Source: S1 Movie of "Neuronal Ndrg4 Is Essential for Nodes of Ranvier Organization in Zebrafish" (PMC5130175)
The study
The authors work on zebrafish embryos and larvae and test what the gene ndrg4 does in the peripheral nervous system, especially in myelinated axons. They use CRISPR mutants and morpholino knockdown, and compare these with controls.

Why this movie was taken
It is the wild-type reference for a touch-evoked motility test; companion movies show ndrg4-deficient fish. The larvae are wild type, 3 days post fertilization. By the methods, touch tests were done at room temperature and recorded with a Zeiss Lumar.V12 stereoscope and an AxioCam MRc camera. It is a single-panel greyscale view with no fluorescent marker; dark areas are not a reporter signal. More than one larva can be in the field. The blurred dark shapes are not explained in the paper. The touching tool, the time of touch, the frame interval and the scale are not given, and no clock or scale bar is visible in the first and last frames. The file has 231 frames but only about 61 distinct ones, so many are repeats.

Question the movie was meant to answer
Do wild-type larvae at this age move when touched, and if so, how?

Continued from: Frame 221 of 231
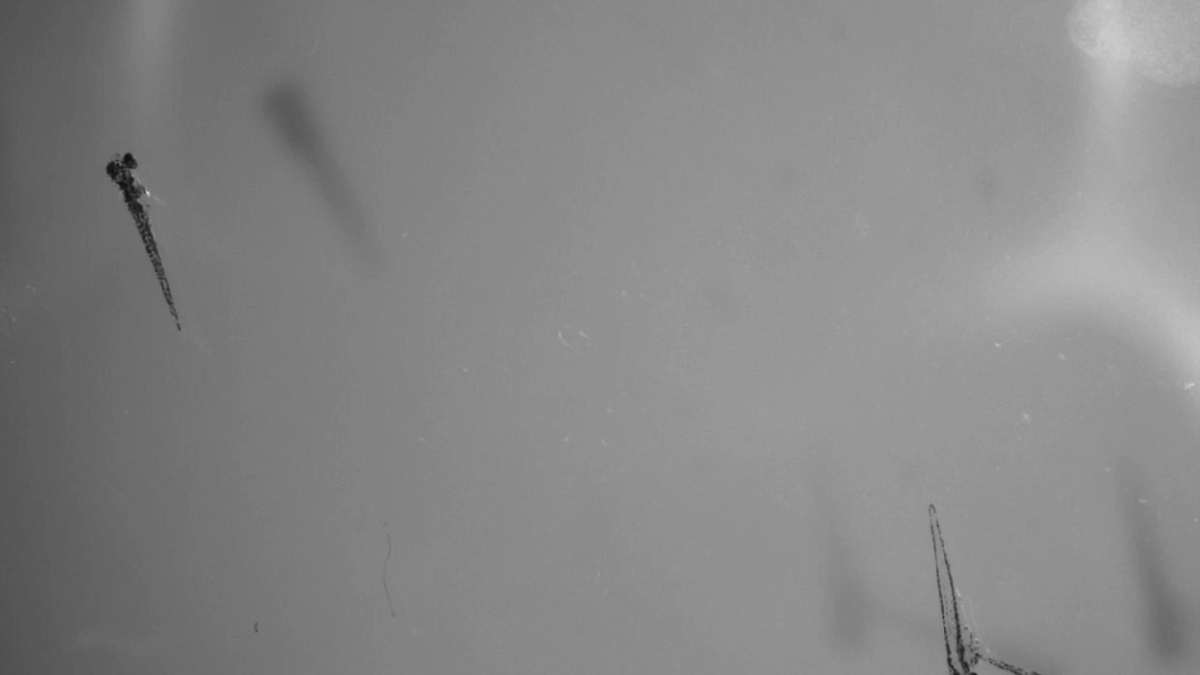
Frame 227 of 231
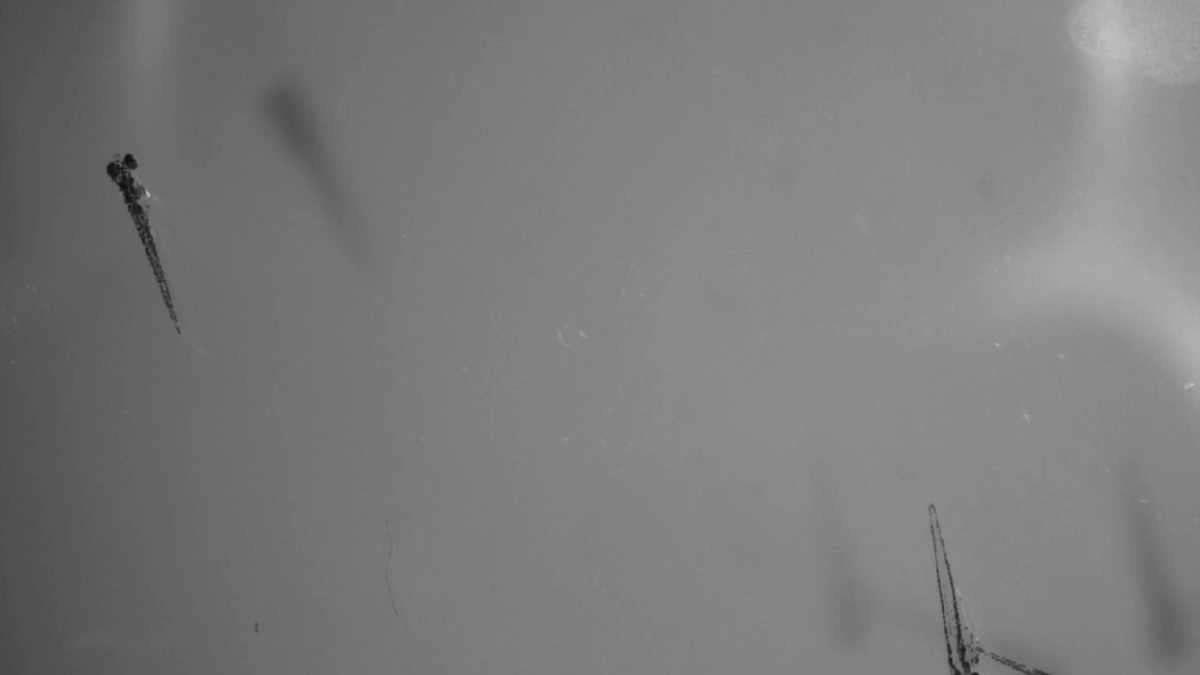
The escaped larva has ended its swimming bout: it holds the same position, heading and straight axis from one recorded image to the next, moving less than a hundredth of a body length, which favours the end of a bout over the midpoint between strokes that I left open. Its spinal swimming circuits have probably gone quiet. From other work, touch-evoked swimming at this age comes in short bouts that end on their own, followed by rest. This fish stays upright for now, so it has not yet rolled back onto its side as some of the resting larvae lay, but only two images show it at rest, too few to say whether it will.

The last larva and the tail beside it also stay still. With the forceps out of view, neither fish is being driven, and nothing here shows that this last larva was ever touched.

The movie therefore shows wild-type larvae going from rest to rapid departure when the forceps reach them, and one probable escapee returning to rest, with contact and the first bend never resolved.

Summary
Wild-type larvae rest until a local stimulus starts a short swimming bout. From other work, Rohon-Beard or trigeminal touch neurons excite hindbrain and spinal circuits, which drive alternating contractions of the trunk muscle; trunk touch can evoke a turn through the spinal cord alone (PMC4904276). No clock is shown, so times are frame numbers.

The first larva stayed still and straight in frames 1-62, then by frame 63 had turned about 55-70 degrees and darted about two body lengths, leaving by frame 70. At frame 77 the recording had cut to a wider view with seven resting larvae. Six left in turn, each the one nearest the forceps tip: by frames 125, 137, 161, 185, 191 and 209. Caught in motion, the first, second and fifth of these had curved tails, consistent with swimming strokes. The third, fourth and sixth departures are inferred from disappearance. One probable returnee was bent at frame 215, straight by frame 221, and at rest in the last image. The last larva was never visibly reached by the tip.

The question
Yes, wild-type larvae at this age respond when the forceps reach them, by swimming away abruptly over one to several body lengths. Frames 58-70, 119-126, 131-143 and 185-197 show this best. Turns ranged from about 55-70 degrees to near reversal, and tails curved to one side or in an S. Neighbours mostly stayed put, which favours touch over general disturbance or chance swimming. In the companion movie of ndrg4 mutants, forceps pushed among twelve larvae only shifted or bent fish by a fraction of a body length and none left, so passive pushing is unlikely to explain these departures.

The answer is clear for whether they move, but only partial for how. Contact, latency, the first bend and Mauthner involvement are never resolved. With no ndrg4-deficient fish in view and no nerve or myelin marker, this movie is only the behavioural reference.

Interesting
1. Resting neighbours tolerated forceps sweeping through nearby water, once the tool had broken the surface (frames 113-167). Lateral-line input may have stayed below the escape threshold, or flow at their skin may have been weak. Confidence is moderate. Calibrated water jets versus light touch, with and without hair-cell ablation, would separate these.

2. Two larvae that rested on their sides showed both eyes while swimming (frames 137 and 191). Vestibular control may right the body during a bout, before the swim bladder visibly inflates. The posture change is fairly certain, its cause is not, since turning could roll the body passively. High-speed filming from two angles, in controls and larvae lacking utricular otoliths, would test it.

3. One larva stopped in view and stayed upright without further stimulus (frames 221-227). Its spinal circuits may end bouts by themselves, with posture outlasting swimming. Confidence is low, from one fish seen at rest in two images. Longer filming and motor nerve recordings would show when drive stops and whether it rolls back.

